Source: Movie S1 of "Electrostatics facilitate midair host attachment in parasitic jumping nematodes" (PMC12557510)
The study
The authors film infective juveniles of Steinernema carpocapsae, insect-parasitic roundworms about 25 µm wide and 400 µm long that can stand, form a loop and jump. They fit physical models to the worms' paths in air to study the roles of electric charge, drag and wind.

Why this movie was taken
It compares a control with a charged host. A living fruit fly (Drosophila melanogaster) is tethered to a copper wire above the upper edge of a grounded wet filter paper carrying the worms, in still air. Left panel ("No Electrostatics"): the fly is grounded. Right panel ("With Electrostatics"): the fly is held at a voltage; the study used 100 to 700 V, but the value here is not given. The two panels are separate recordings, with jumps of comparable speed. High-speed side view, no fluorescent marker; filmed at 10,000 frames/s according to the methods and shown 83.3 times slower than real time. No clock or scale bar; in the study's charged-fly tests the fly was about 5.1 or 6.2 mm above the paper.

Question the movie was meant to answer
What path does a jumping worm take, and where does it end up, when the fly above is grounded compared with charged?

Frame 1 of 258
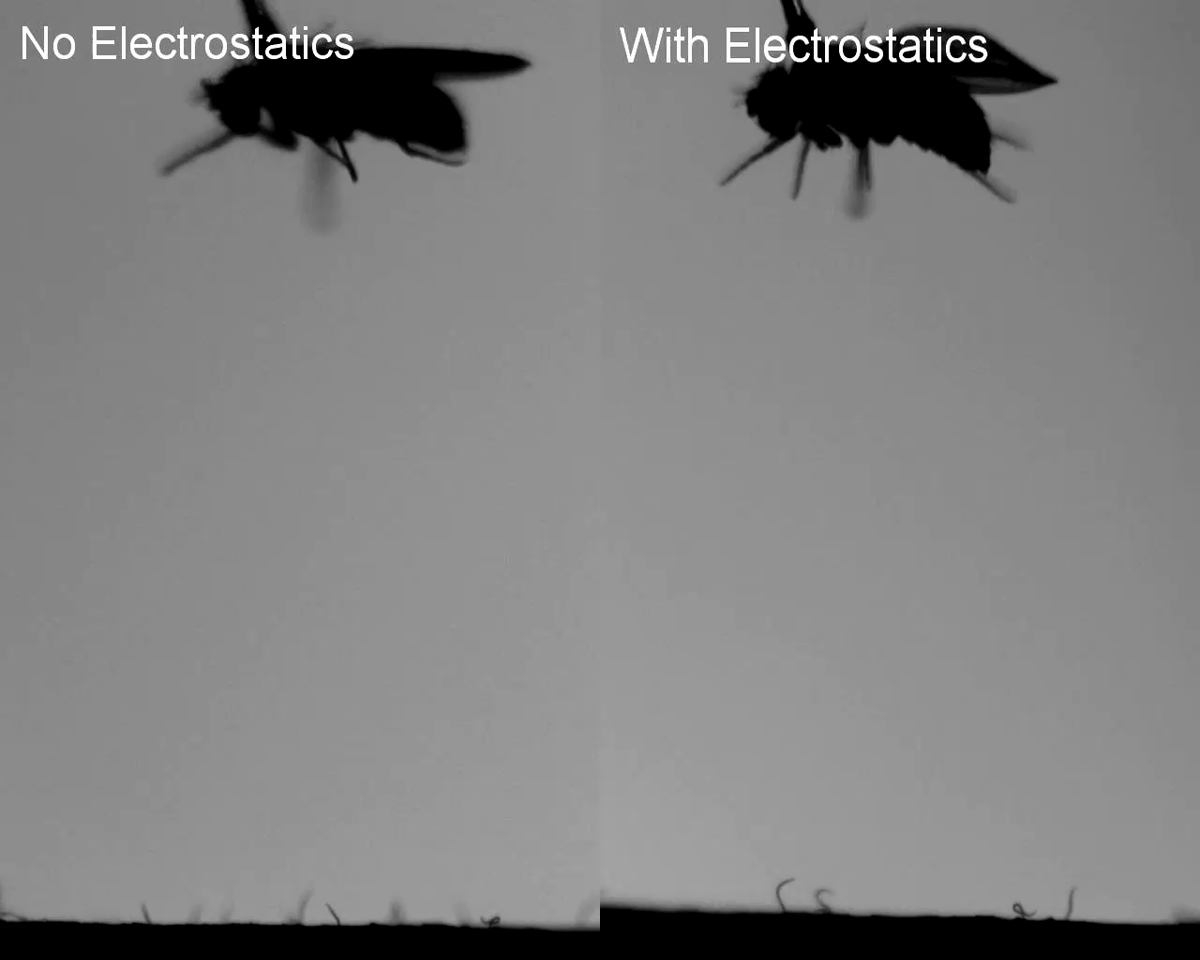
The infective juveniles of *Steinernema carpocapsae* are waiting at the edge of the wet paper, and none is visibly airborne in either panel. This non-feeding stage ambushes insects and carries symbiotic *Xenorhabdus* bacteria that help kill the host. Several juveniles stand on their tails, straight or hooked, lifting the body clear of the water film that would otherwise hold it down. In each panel one is curled into a compact coil near the surface, which could be the loop that precedes a jump, though this silhouette cannot show whether it is loaded. From other work, a jumper bends until its front end meets its body, where a water film holds the loop closed; the bent body stores elastic energy, and abrupt release throws the worm upward faster than muscle alone could.

The target is a tethered fruit fly, several body lengths of the worm above. Flying insects can carry static charge. A charged fly should draw opposite charge through the grounded paper into a moist, standing worm, and a worm that keeps this charge at takeoff should be pulled toward the fly. The grounded fly removes that pull, leaving launch momentum, drag and gravity. The experiment therefore asks whether charge can redirect a jump after the worm has lost all contact with the ground.

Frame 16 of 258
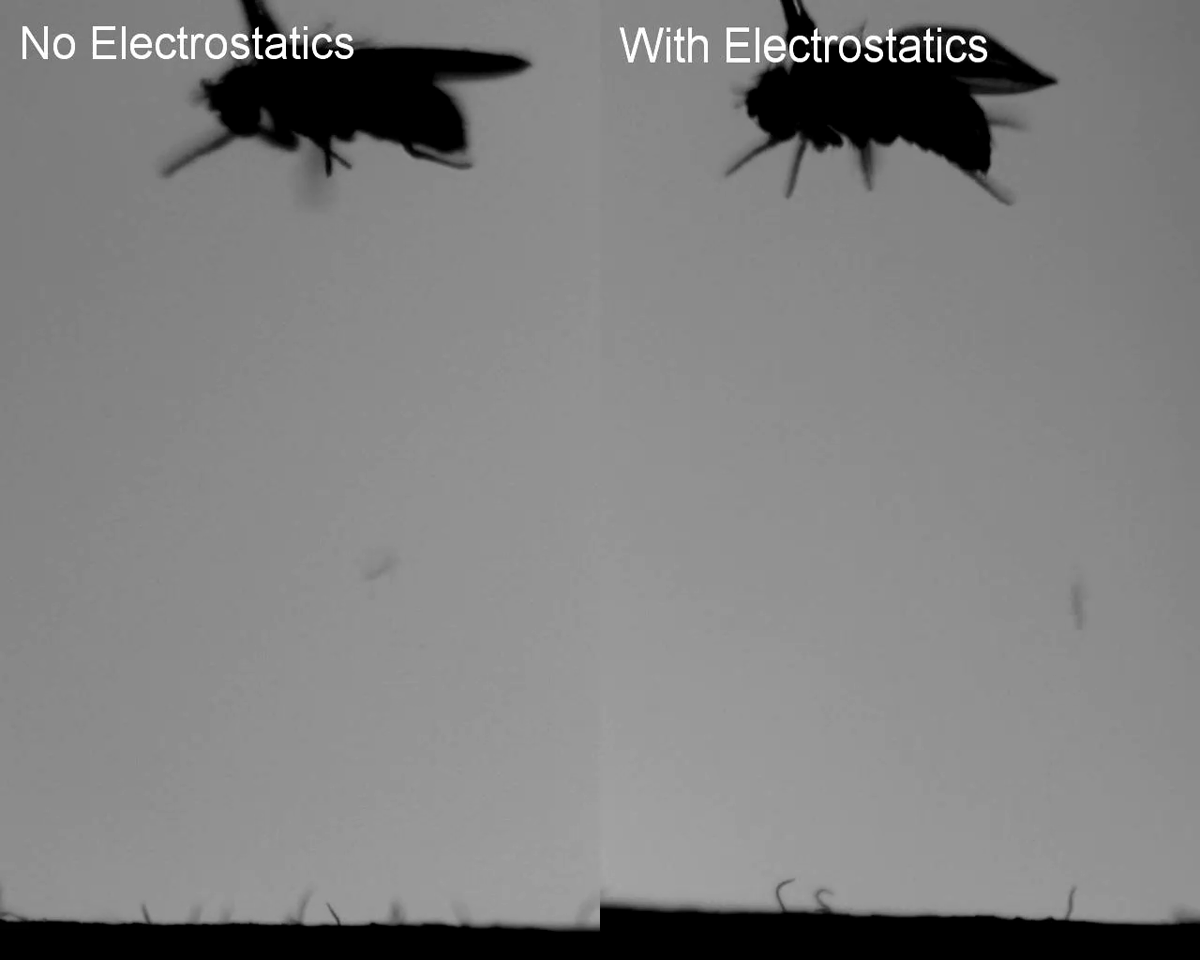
Both coiled juveniles have jumped, so each coil was a loop ready to release, which settles the doubt in the first note. By their first airborne views the bodies have opened out, and they tumble end over end as they rise, which fits the sudden release of stored bending energy. The neighbouring juveniles stay standing.

Each jumper has covered a little under half the gap to its fly, and both are slowing: the height gained per frame has fallen by about half. Gravity alone probably cannot explain such rapid slowing. Air drag is the likely main cause, because so small and light a body carries little momentum for its surface area.

The control worm drifts in beneath its fly, whereas the worm below the charged fly drifts outward past the abdomen. These headings were probably set at takeoff. The slowing is similar in both, so no electrostatic pull is evident yet; the worm is still far from the fly and launch momentum may mask a weak force.

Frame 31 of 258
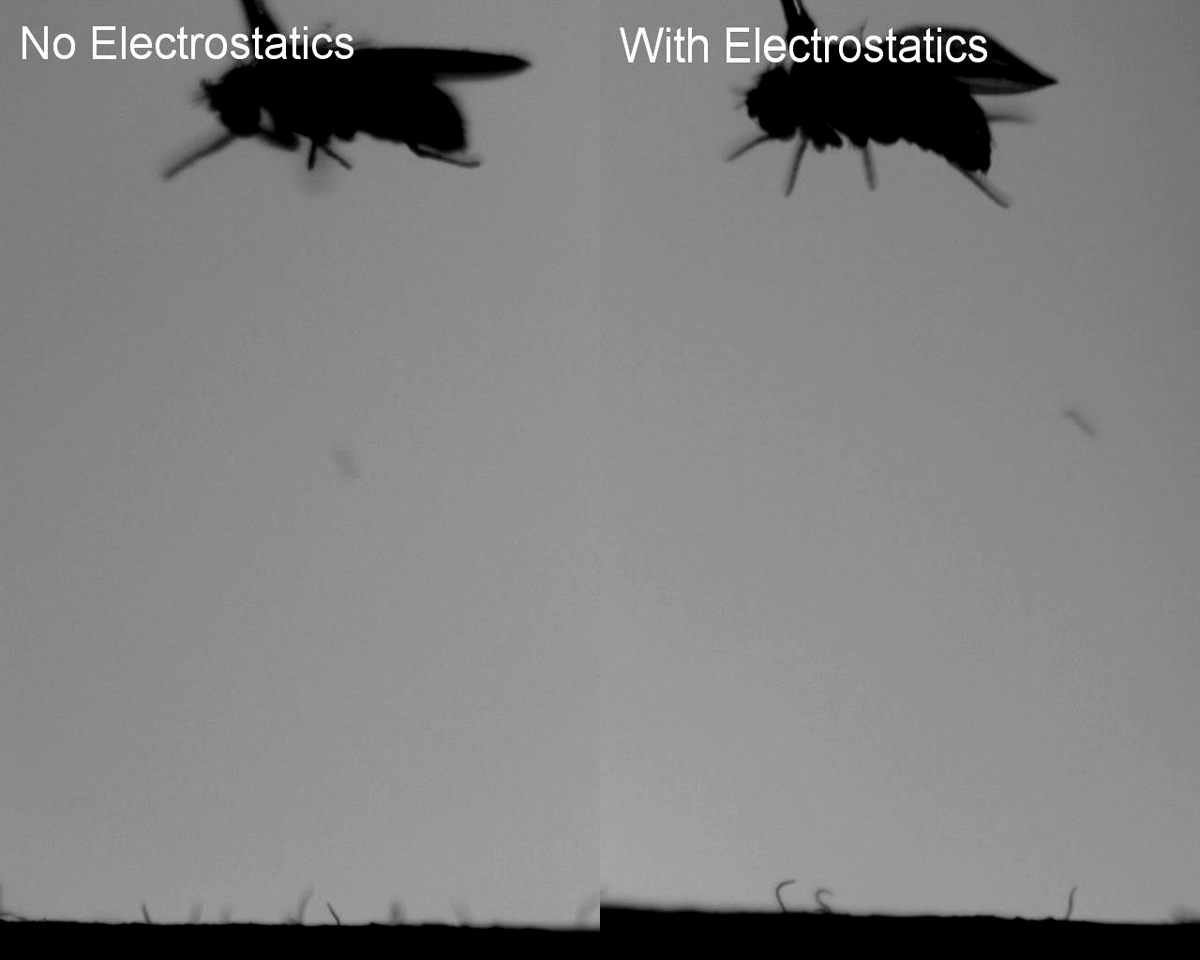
The worm below the charged fly is probably now being pulled by its host's electric field, because the two flights have begun to separate. The control juvenile keeps losing speed to drag and gravity, and its rise per frame falls by about 70%. The other juvenile loses only about 40% and is now the higher of the two. Its outward drift has also stopped and turned slightly back toward the fly. Drag can halt sideways motion but cannot simply reverse it, so an attractive force fits best. The shift is well under a body length, though, and a tilted, slender body can also slip sideways as it moves through air.

Both tumbles have died down. The control worm's tilt settles within the interval, which fits viscous damping of its spin. The worm near the charged fly swings from upright to oblique, then begins swinging back, with its upper end leaning toward the fly. A field torque on the moist, conductive body may explain that reversal, but this is a guess.

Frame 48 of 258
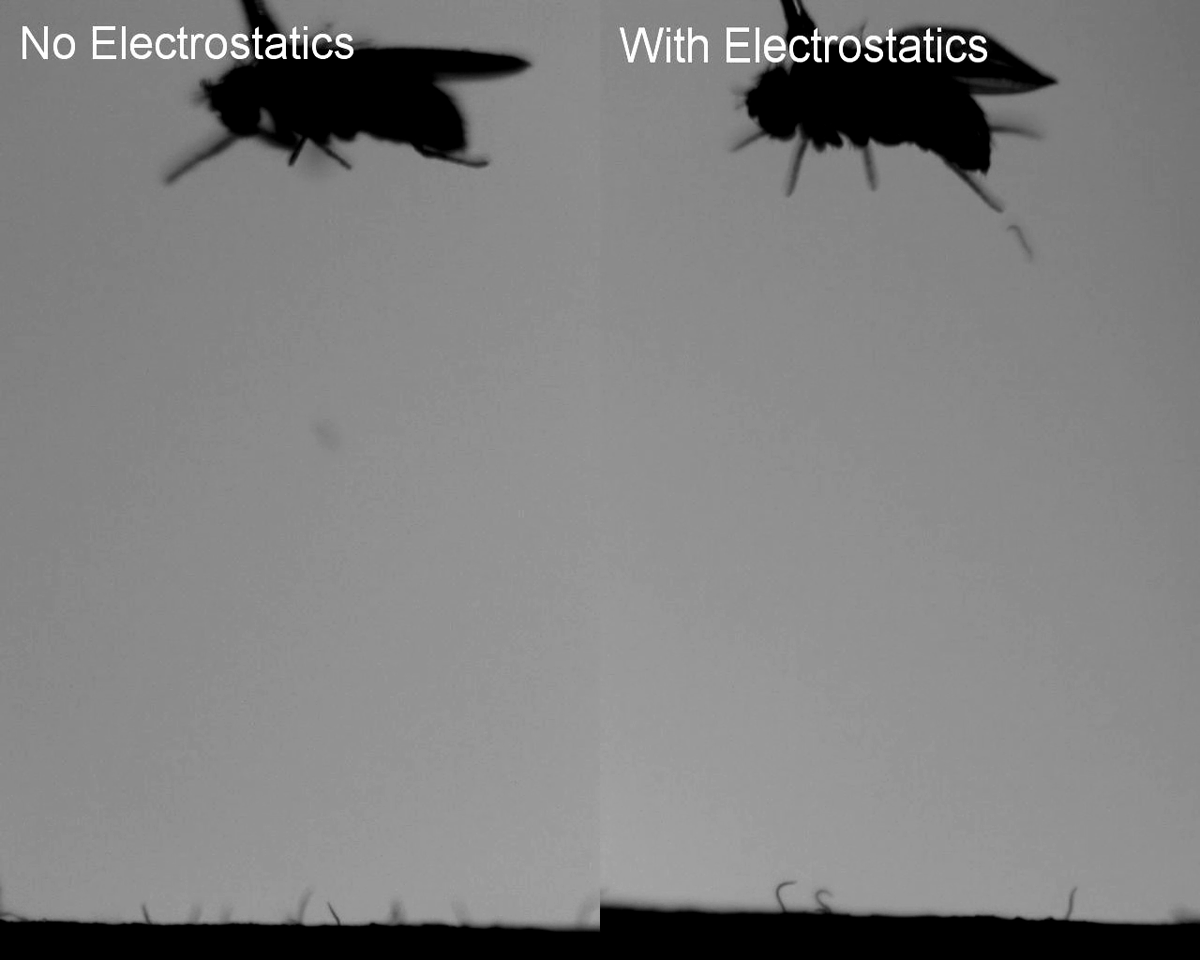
The charged fly is now pulling its juvenile in, and the doubt in the last note about passive sideways slip can largely be dropped. The worm stops slowing: its rise per frame holds steady at first, then increases by roughly 40% as it nears the fly, while its drift toward the fly grows about fivefold. A coasting body cannot speed up against both gravity and drag, and no wingbeat is visible that might draw air upward. The late surge fits electrostatic attraction that strengthens at close range.

The worm is heading for the hind leg and ends less than a body length from its tip, without visible contact. Field concentrated around that projecting leg may help steer it. The body swings upright, then tilts along its approach with a bent end leading, perhaps through field torque. Its sharpening outline suggests that it is also moving in depth.

The control worm has nearly stopped rising, close to its peak and well short of the grounded fly.

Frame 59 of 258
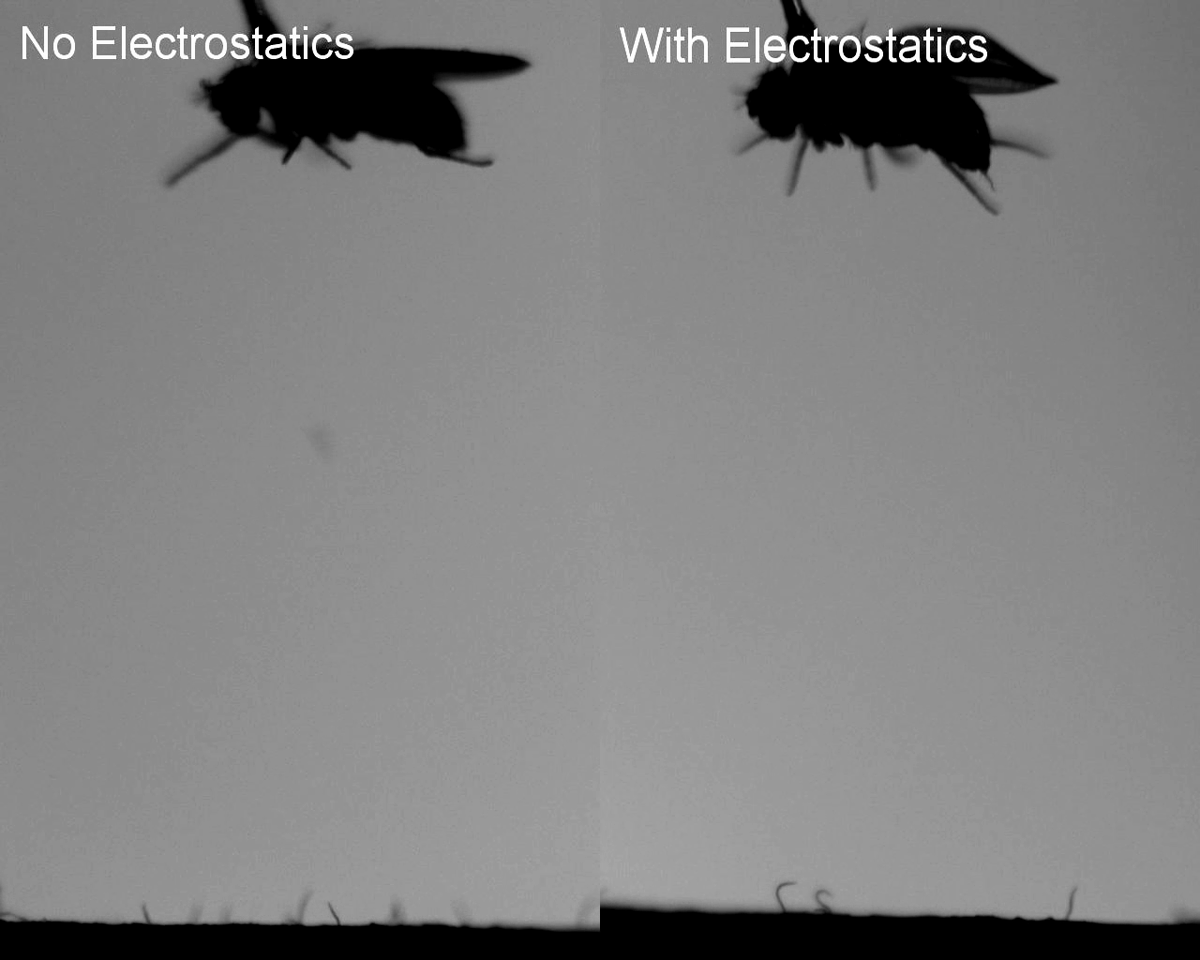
The charged fly has captured its juvenile. The worm's leading, bent end meets the tip of the hind leg in side view, then within two more frames it reaches the rear of the abdomen while the trailing end is still level with the leg tip. It may have grazed the leg, but it does not stop there. A thin strand, absent before, now projects below the abdominal tip. It is almost certainly the worm's free end, with the rest hidden against the fly. The strand swings forward across the hind leg and back again within about 3 ms, while its base stays put. A swing this fast is probably passive, the body recoiling about an anchored end after impact, and it shows attachment without a bounce. The water film on the cuticle probably holds the worm by capillarity, since charge shared on contact could otherwise weaken the attraction or even cause repulsion. The side view cannot show depth, but a swing about a fixed base strongly supports contact.

A blurred leg also begins to swing down from behind the fly's belly within about 1–2 ms of the worm's arrival. That is probably too soon for a touch reflex, so the movement was more likely under way already.

The control juvenile has passed its peak and begun to sink slowly, still drifting slightly headward. With its launch momentum spent and no pull from the grounded fly, gravity takes over while drag keeps the descent slow.

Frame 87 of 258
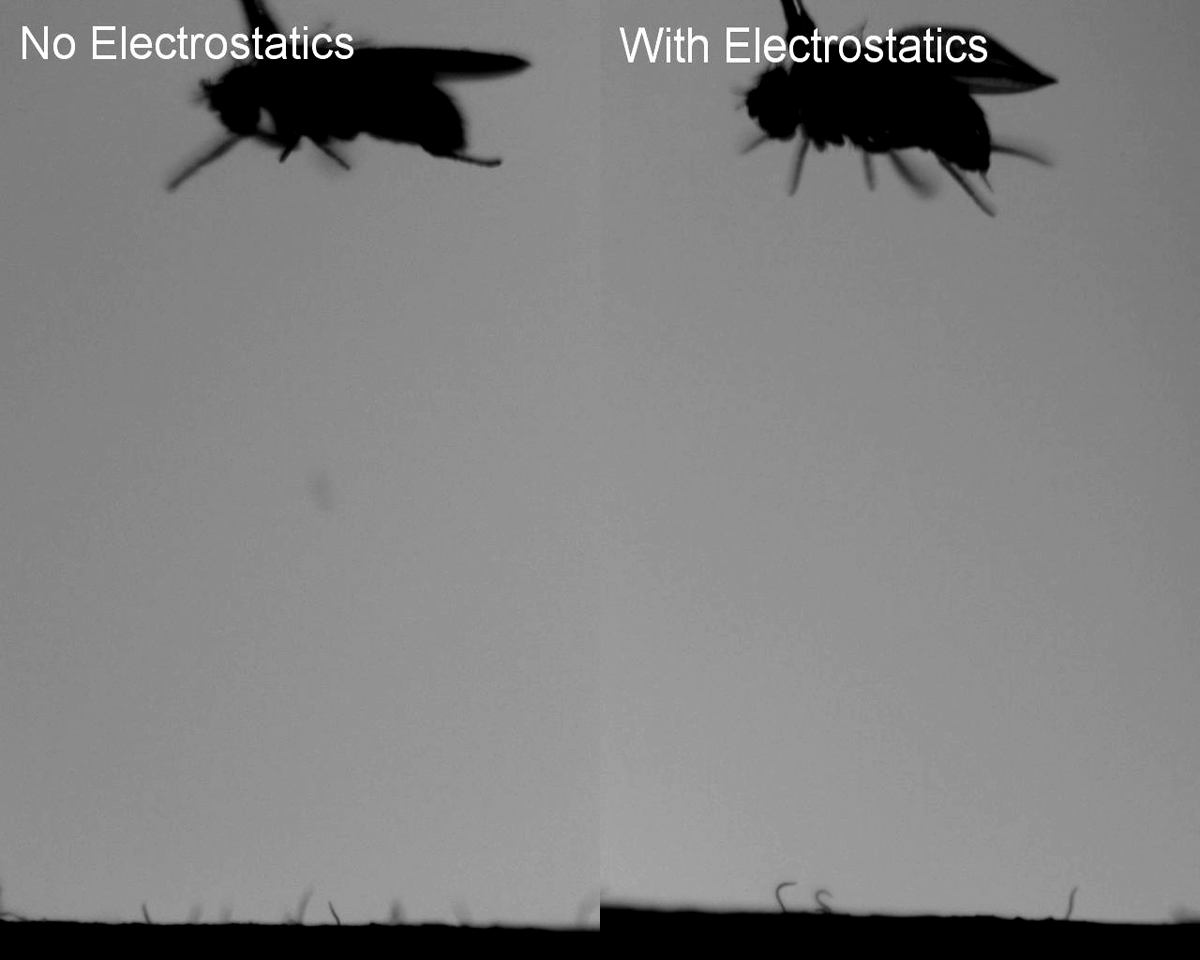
The control juvenile is now falling passively. It sinks by about one body length; its descent speeds up at first, then the gain tails off. This fits air drag growing with speed until it nearly balances the tiny worm's weight. Its slight headward drift dies out and the fall is nearly vertical, so nothing is drawing it toward the grounded fly. The body turns slowly more upright. Its launch spin had already died away, since its tilt hardly changed around the peak, so this new turning probably comes from airflow on an unevenly bent body.

At the charged fly, the worm's presumed free end swings toward the hind leg once more and back, through a smaller arc, while its base stays at the abdominal tip. That damped second swing, about 3 ms after the first, strengthens the case for an anchored end rather than a brief collision, with capillary adhesion the likely hold. The blurred leg extends further. About a quarter of the way through this interval that panel stops changing and becomes a held image, so it records only about 6 ms of attachment and cannot show whether the worm stayed on. The grounded fly, with no worm on it, also shifts a hind leg slightly.

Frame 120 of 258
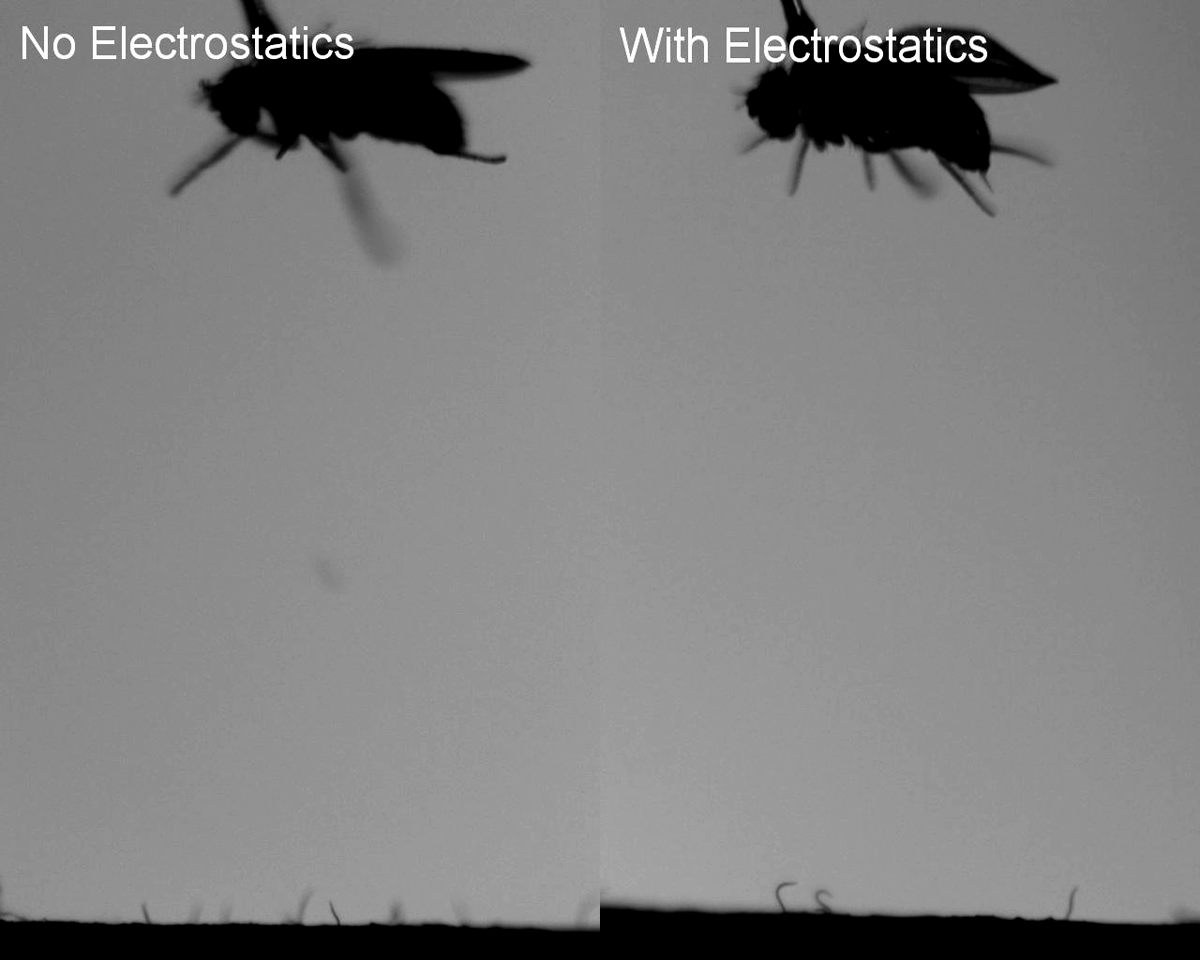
The control juvenile has probably reached terminal velocity, with air drag now balancing its tiny weight. It falls almost straight, losing between one and two body lengths of height at a nearly constant rate, which strengthens the earlier reading that its descent was levelling off. Its body tips from nearly upright to more oblique, and its headward drift gives way to a very slight rearward one. That shift follows its lower end, as expected for a slender body meeting less resistance along its length than across it, so no sideways electric force is needed.

The grounded fly swings a leg far downward, quickly at first and then more slowly. No worm has touched it, so the movement is probably spontaneous, and the charged fly's leg movement cannot be taken as a response to contact.

The charged fly and the presumed worm end below its abdominal tip are only a held image here, so they say nothing more about how long adhesion lasts.

